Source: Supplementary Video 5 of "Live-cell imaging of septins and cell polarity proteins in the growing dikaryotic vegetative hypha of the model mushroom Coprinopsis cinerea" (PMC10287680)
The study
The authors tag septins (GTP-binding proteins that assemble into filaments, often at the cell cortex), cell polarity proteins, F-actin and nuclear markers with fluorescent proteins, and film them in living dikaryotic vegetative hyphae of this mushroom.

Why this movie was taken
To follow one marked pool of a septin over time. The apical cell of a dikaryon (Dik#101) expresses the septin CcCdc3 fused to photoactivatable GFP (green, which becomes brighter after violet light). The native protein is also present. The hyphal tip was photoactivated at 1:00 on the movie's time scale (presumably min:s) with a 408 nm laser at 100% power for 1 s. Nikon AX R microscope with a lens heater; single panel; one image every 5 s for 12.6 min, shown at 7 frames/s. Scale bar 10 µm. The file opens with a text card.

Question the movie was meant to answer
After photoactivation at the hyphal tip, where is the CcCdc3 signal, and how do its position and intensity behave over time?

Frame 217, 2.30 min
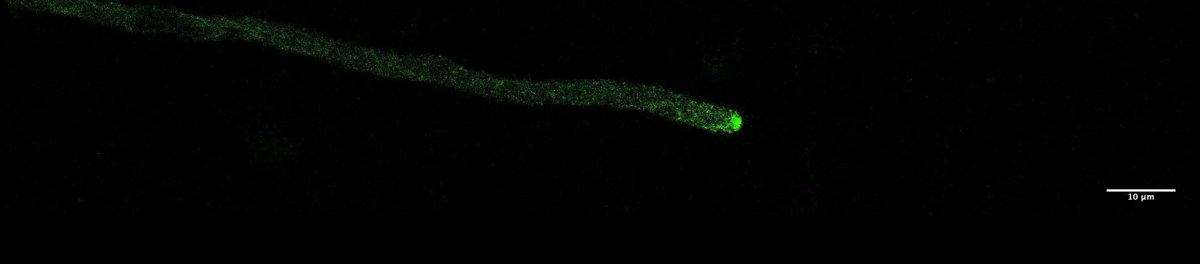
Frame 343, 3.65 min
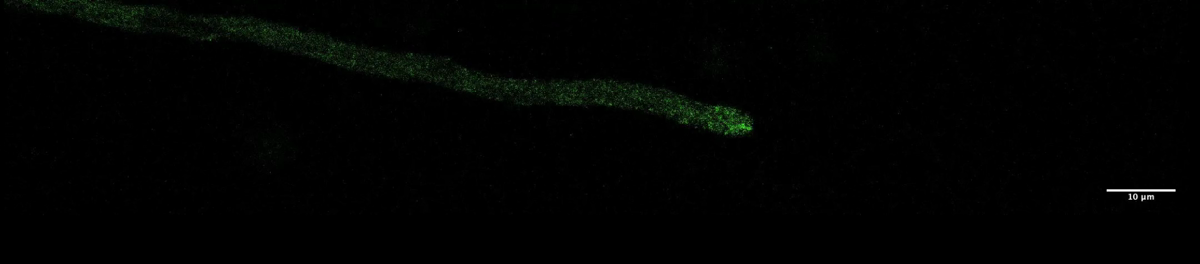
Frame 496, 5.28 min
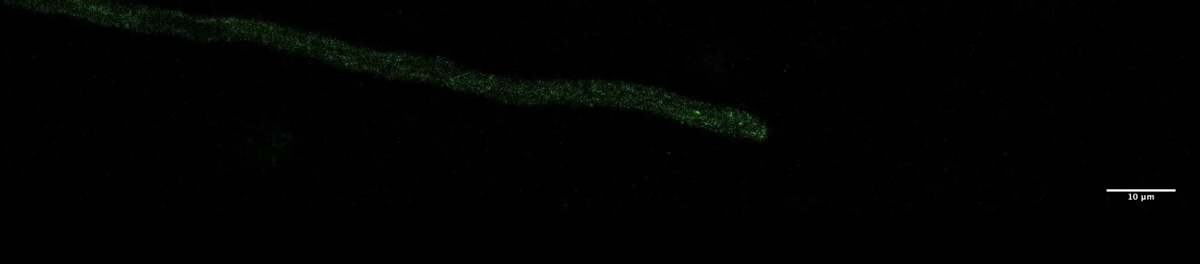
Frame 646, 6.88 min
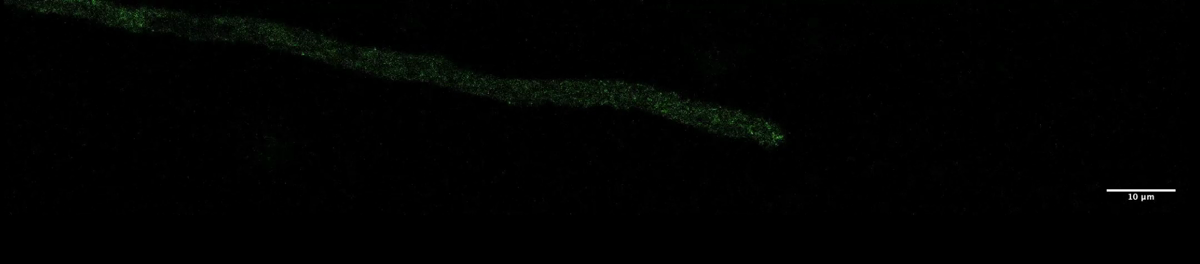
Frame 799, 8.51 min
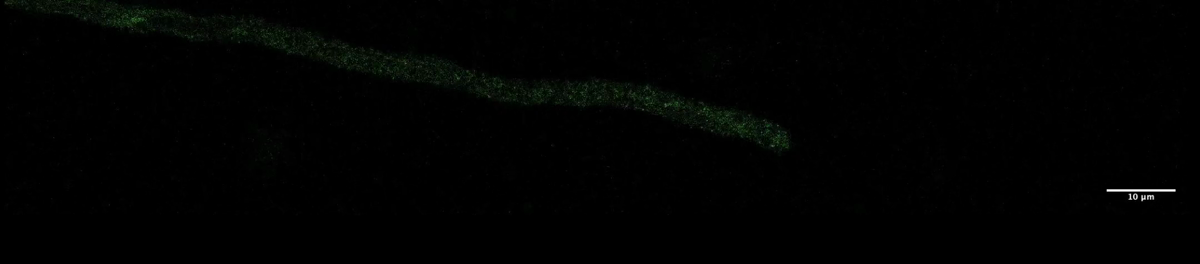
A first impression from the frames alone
A compact punctum moves rearward in runs and pauses while the cap fades. Frames: a bright punctum is visible about 9 µm behind the tip at 5.03 min, about 10 µm at 5.28 min and about 13–14 µm at 5.76 min. It moves back in the laboratory frame, so growth away from a fixed spot does not explain it. No equally bright body appears before the pulse. Knowledge: in Ustilago, septins travel on motile endosomes. Inference: this could be activated septin leaving the tip on a carrier or as a large oligomer. It is slow, with long pauses, compared with typical motor-driven endosomes, so attachment to slower cortical or cytoplasmic flow is also possible.

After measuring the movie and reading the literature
Bright septin spot moves back from hyphal tip
In one growing mushroom hypha whose tip septin had been lit up with violet light, one compact bright spot moved about 8 µm backward; the authors already report and plot this, and neither what carries it nor whether it came from the tip cap is settled.

A growing hypha keeps a septin dome at its tip. Here CcCdc3 carrying photoactivatable GFP was activated at the tip and followed in one hypha. The first reader saw one bright spot move rearward in runs and pauses as the cap faded.

What is missing comes first: there is no second marker, drug, untagged hypha or second activated hypha, so cause and carrier cannot be tested. Two tests I could run went against the fuller reading.

Seen, in 1 of 1 activated hypha: one compact spot travels 8.4 µm rearward over f430-577 while the tip advances. The same tracker on shuffled images scores 27-31 per image against 44.7 for the real order. Stage drift is ≤0.1 px. The 11 pre-pulse images give a weaker best path (25.8, against 37-56 for equal lengths of the track).

Not established: runs and pauses. The fitted segments look stepped, but shuffling the order of the same steps gives as much departure from steady motion in 19.5% of trials. Also not established: departure from the cap. One path leads back to the cap, but another spot already sits near x 720 in f394-427 and joins the same track. Speed depends on the interval: the card and Table S4 say 5 s, but 255 images in 12.6 min means about 3 s. Segment speeds are 0.12-0.13 µm/s at 3 s, about 0.07-0.08 at 5 s.

Carrier or flow? With static background removed and the spot masked, the remaining signal still shows a weak rearward shift similar to that of the spot. It may be the spot's halo, other dim particles or flow. An earlier, less sensitive version peaked between 0 and -5 px, and Cdc10 patches in Movie 8 are almost still, but in another strain and temperature. I therefore hold 0.75 for a septin-bearing body moving rearward, only 0.45 for movement independent of its surroundings, and 0.25 for an endosome. Movies 1-3 and 8 cannot test it.

The event is not new. The authors report the signal 'as a particle moving backward after 2–3 min from the photo-activation', title Fig. 1h 'backward movement', and plot it in Fig. 1i. They leave the septin-endosome relation open. In Ustilago, Cdc3 mRNA and protein already ride endosomes. What remains here is a distance, an approximate speed and a list of what one movie cannot decide. Co-imaging with an endosome marker, cytoskeletal drugs, activation away from the tip and untagged hyphae would decide it.

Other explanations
(1) Shared rearward movement (cortical or cytoplasmic flow, or several dim particles): about 0.3. For: after removing the static background and masking the spot, correlation still peaks rearward at -1, -4, -7, -7 px for 1-4 images, close to the whole-zone shift of -2, -4, -7, -8; Fig. 1i shows other rearward streaks by eye. Against: the masked peaks are weak (0.09-0.20; about 0.10 against 0.06 at the mirror shift for 2 images) and may be the spot's unmasked halo; an earlier version without background removal peaked between 0 and -5 px; the line scan at f430-600 was no better than shuffles (1.26 against up to 1.25); Cdc10 cortical patches stay nearly still for 60 s in Movie 8, though that is another strain, septin and temperature. (2) Unrelated flickering spots joined by the tracker: about 0.07 for f430-577 (shuffles 27-31 against 44.7), but about 0.5 for any link back to the cap. (3) Autofluorescent or non-septin granule: about 0.1; no untagged control; late stationary spots are for it, absence before the pulse against it (11 images). (4) Drift or growth artefact: excluded (≤0.1 px against 56 px). (5) Saturation: excluded for the track; saturated cap pixels are absent in the sampled images from f286 on.

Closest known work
PMC10287680 (source; passages and figures opened) is nearest: same movie, same particle, reported and plotted. Left as new: only distance, approximate speed, and the statement that steady motion, flow and cap origin are undecided. PMC4466420 (U. maydis, passages opened): cdc3 mRNA and Cdc3 protein transported on shuttling endosomes; differs in bidirectional, microtubule-dependent movement and no photoactivated tip pool. PMC4148197 (review, passages opened): Cdc3 and Cdc12 bind moving early endosomes. PMC2946335 (U. maydis, passages opened): septin band behind the tip and Sep4 fibres; no moving puncta in those passages. PMC3963935 (A. nidulans, passages opened): no motile puncta in those passages. PMC3653863 (N. crassa): abstract opening only, not opened.

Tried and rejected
My first draft claimed evidence against bulk flow from a masked correlation. Removing the static background reversed this: a weak rearward shift remains, so the claim is withdrawn. It also listed runs and pauses as shown; permuting the steps gives p = 0.195, so that is withdrawn. It called the cap link dim; tracking without the cap shows a competing start at x about 720. The first shuffle test included cap images and was repeated without them. Line scan: no further moving streaks above shuffles at f430-600; at f265-430 best 1.10 against shuffles up to 1.12, and at f600-900 only near-zero speeds stand out. A fixed threshold for counting spots was too low to discriminate. First Movie 8 kymograph spoiled by label text, redone; automatic tip finding there failed and was not used.

